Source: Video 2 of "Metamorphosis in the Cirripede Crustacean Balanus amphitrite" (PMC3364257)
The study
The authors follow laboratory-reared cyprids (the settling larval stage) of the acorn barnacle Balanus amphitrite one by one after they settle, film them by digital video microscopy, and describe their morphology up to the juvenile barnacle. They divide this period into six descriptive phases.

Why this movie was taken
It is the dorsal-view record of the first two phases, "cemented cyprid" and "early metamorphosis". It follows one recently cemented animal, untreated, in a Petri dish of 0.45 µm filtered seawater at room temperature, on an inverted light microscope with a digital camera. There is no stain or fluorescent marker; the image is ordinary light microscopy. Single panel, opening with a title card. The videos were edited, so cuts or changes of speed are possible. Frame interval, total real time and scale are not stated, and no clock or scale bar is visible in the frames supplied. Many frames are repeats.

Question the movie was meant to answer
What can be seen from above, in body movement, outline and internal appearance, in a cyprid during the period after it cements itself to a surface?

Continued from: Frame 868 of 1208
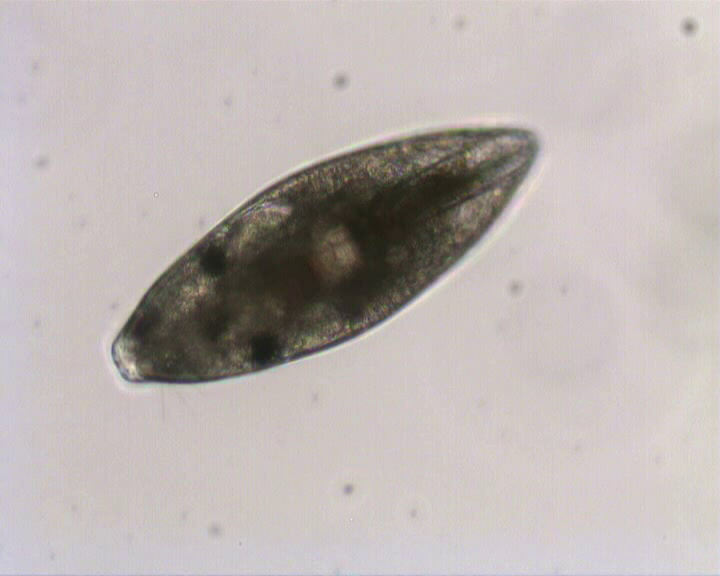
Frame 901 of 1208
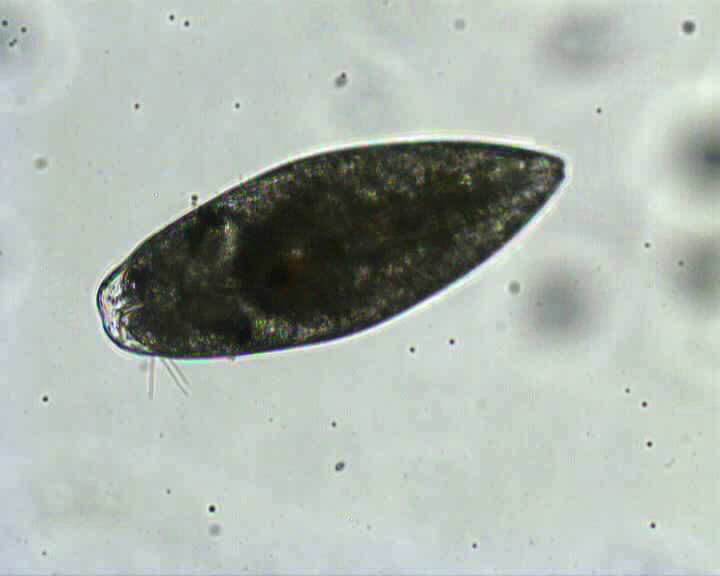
The front tissue appears to have drawn back farther from the larval carapace, as expected if apolysis is advancing. After a fade to black of unknown duration, the clear cap at the tip is wider and crossed by bright strands, which may be stretched tissue connections, antennular parts or folds in the old cuticle. An oval particle on the dish, probably the same one as before the fade, lies at nearly the same distance from the front setae, so the larva is probably still anchored there.

Around that anchor the body axis has swung by roughly ten degrees. The body is about 5% broader but hardly longer, with the eyes slightly farther apart. A flatter pose probably explains this better than growth, but it could also exaggerate the cap. The animal can therefore still shift, actively or passively, despite its earlier stillness.

The compound eyes and reddish midbody spot persist. The limb setae and mantle margins are no longer distinct and the pale midbody patch is lost in darker tissue, but focus and exposure also changed, so tissue breakdown cannot be inferred.

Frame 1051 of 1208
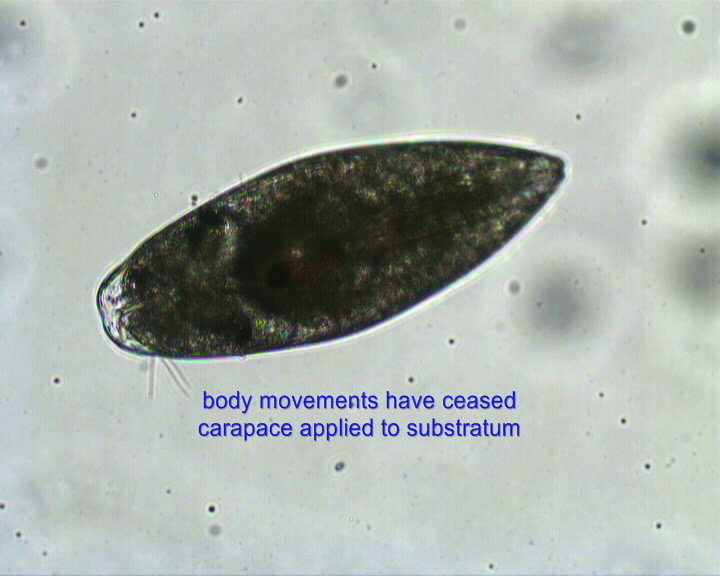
The cyprid has stopped moving and now lies against the surface. The authors place this clip two hours later and state that separation has increased, movements have ceased and the carapace is applied to the substratum. The fade noted earlier therefore hid about two hours, time for the wider front cap and swung axis to develop gradually.

The stillness is real and not a frozen image, because fine particles keep wandering while the front tip, eyes, reddish spot and rear hold position. Lying flat supports my pose explanation for the broader outline. Either the antennules pulled the body down or the loss of muscle tone let it settle; a low position would probably bring the future base close to its site.

The cap and its strands do not visibly change, so apolysis is too slow to follow here. The compound eyes blur and return with refocusing, whereas a dense, rounded mass behind them persists, possibly gut or condensed trunk tissue.

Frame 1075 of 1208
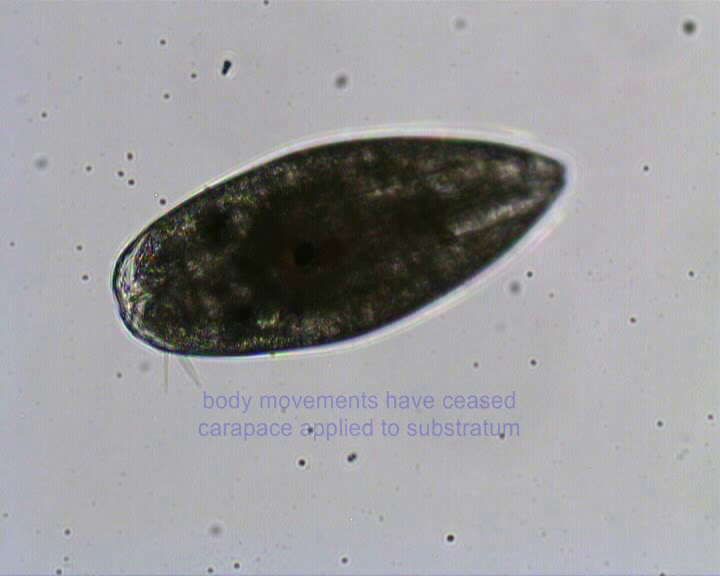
The cyprid stays motionless to the end of one clip and then reappears in another with a broader body. Across a cut of unknown length, its width has grown by about 7% while its length is almost unchanged, and the bluntly projecting front has become rounder. The lighting differs and nearly all the loose particles are rearranged, but an oval particle that stayed put on the dish, probably the same one, keeps its distance from the front setae to within one or two percent of body length. The antennular anchor has therefore probably held, and the small shift of the setae in view belongs to the field.

The compound eyes now lie about a seventh closer together and farther inside the carapace margins. Tissue drawing inward during apolysis could do this while the valves spread; roll, flattening or a different focal plane could contribute. The front strands persist, so separation continues without a measurable advance. A pale wedge reappears near the rear, probably limb setae or the mantle opening.

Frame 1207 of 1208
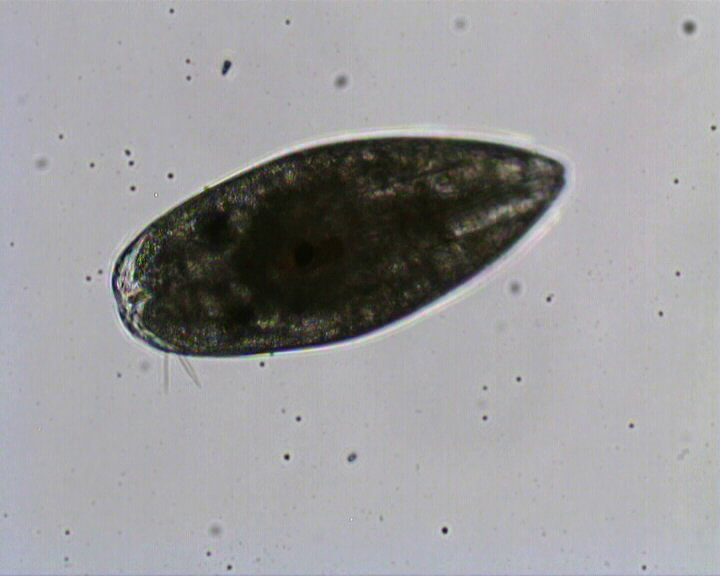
The cemented cyprid lies completely still with a broader body, which the authors date to two hours later. The cut just before therefore hid about two hours, and if each caption counts from the previous clip, some four and a half hours have passed since Phase 1. Broadening puts the margins farther out but cannot bring the compound eyes closer together, so the eyes have probably also been carried inward with the retracting tissue, unless roll or focus misleads. The carapace valves probably spread as adductor muscle tone falls or the tissues inside change shape; growth is unlikely in an animal that does not feed.

No further widening is visible here. The outline, front setae and pale rear wedge hold position while loose particles wander, so this is a living pose or a quiet one, not a frozen image. The bright front strands persist, and apolysis makes no measurable advance. The eyes and reddish midbody spot grow clearer late, probably through refocusing. The movie ends with the larval eyes and carapace still present, so metamorphosis is under way but the moult has not happened.

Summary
A cemented cyprid is a swimming larva turned into a fixed animal: cement holds its antennules while the epidermis withdraws from the larval cuticle, beginning the change toward a juvenile. In Phase 1 (frames 178 to 544), the carapace pitched in bouts about a point near the compound eyes, with the limbs extended behind. Antennular and trunk muscles probably powered this. The authors' card places Phase 2 30 minutes later: a clear cap separated front tissue from carapace, the limbs were drawn in, and the rear mantle margins came together by frame 793 with a last small swing, after which the body was nearly still. Two hours later, by caption, the cap was wider and crossed by strands, and movement had stopped. After a further two hours, the body was about 7% broader and its front rounder. If the captions add up, this spans about four and a half hours. The frames give no other real time. Eyes and carapace were still present at the end, and no moult was seen.

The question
The movie answers partly. Movement is clearest: bouts of pitching in Phase 1 (271 to 544), near stillness (793 to 868), then complete stillness while loose particles still wandered (901 to 1207). In a pulse, the carapace's projected length changed by about a sixth to a fifth while its width did not, as tilting would produce. Outline also changes, from a carapace with trailing limbs (502) to a closed, pointed rear (793) and finally a broader body with a blunt front (1207). Internally, front separation appears at 643 and is larger by 901, although pose could exaggerate it, while the eyes remain visible. The sharp specks that never move are dust on the optics. An oval particle on the dish is a better landmark: it is probably the same one throughout Phase 2 and keeps nearly the same distance from the front setae across both cuts, so the anchor probably held. The transitions themselves mostly fall inside cuts, and a single dorsal view cannot show carapace height, muscle state or tissue breakdown.

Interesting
First, the compound eyes lie about a seventh closer together in the last clip although the body is broader (1072 versus 1207). The eyes may be carried inward with retracting epidermis while the carapace valves spread; in the stalked barnacle Scalpellum they move ventrally before the moult (PMC5842884). I am fairly sure of the spacing, less of the cause, since roll and low contrast interfere. Simultaneous side views or optical sectioning with a cuticle stain would test it.

Second, the limbs withdraw and the rear closes before movement stops entirely. This may be active sealing by trunk and adductor muscles, protecting the moulting space. The posture change is clear; its purpose is a guess. Unbroken filming with muscle labelling, or a muscle relaxant applied at this point, would test it.

Third, pitching continues after cementation, pivoting near the eyes. It could work the curing cement or settle the body's orientation, or simply be leftover searching behaviour. I am fairly sure of the pivot, unsure of function. Immobilising larvae just after cementation, then measuring bond strength and final orientation, would separate these.

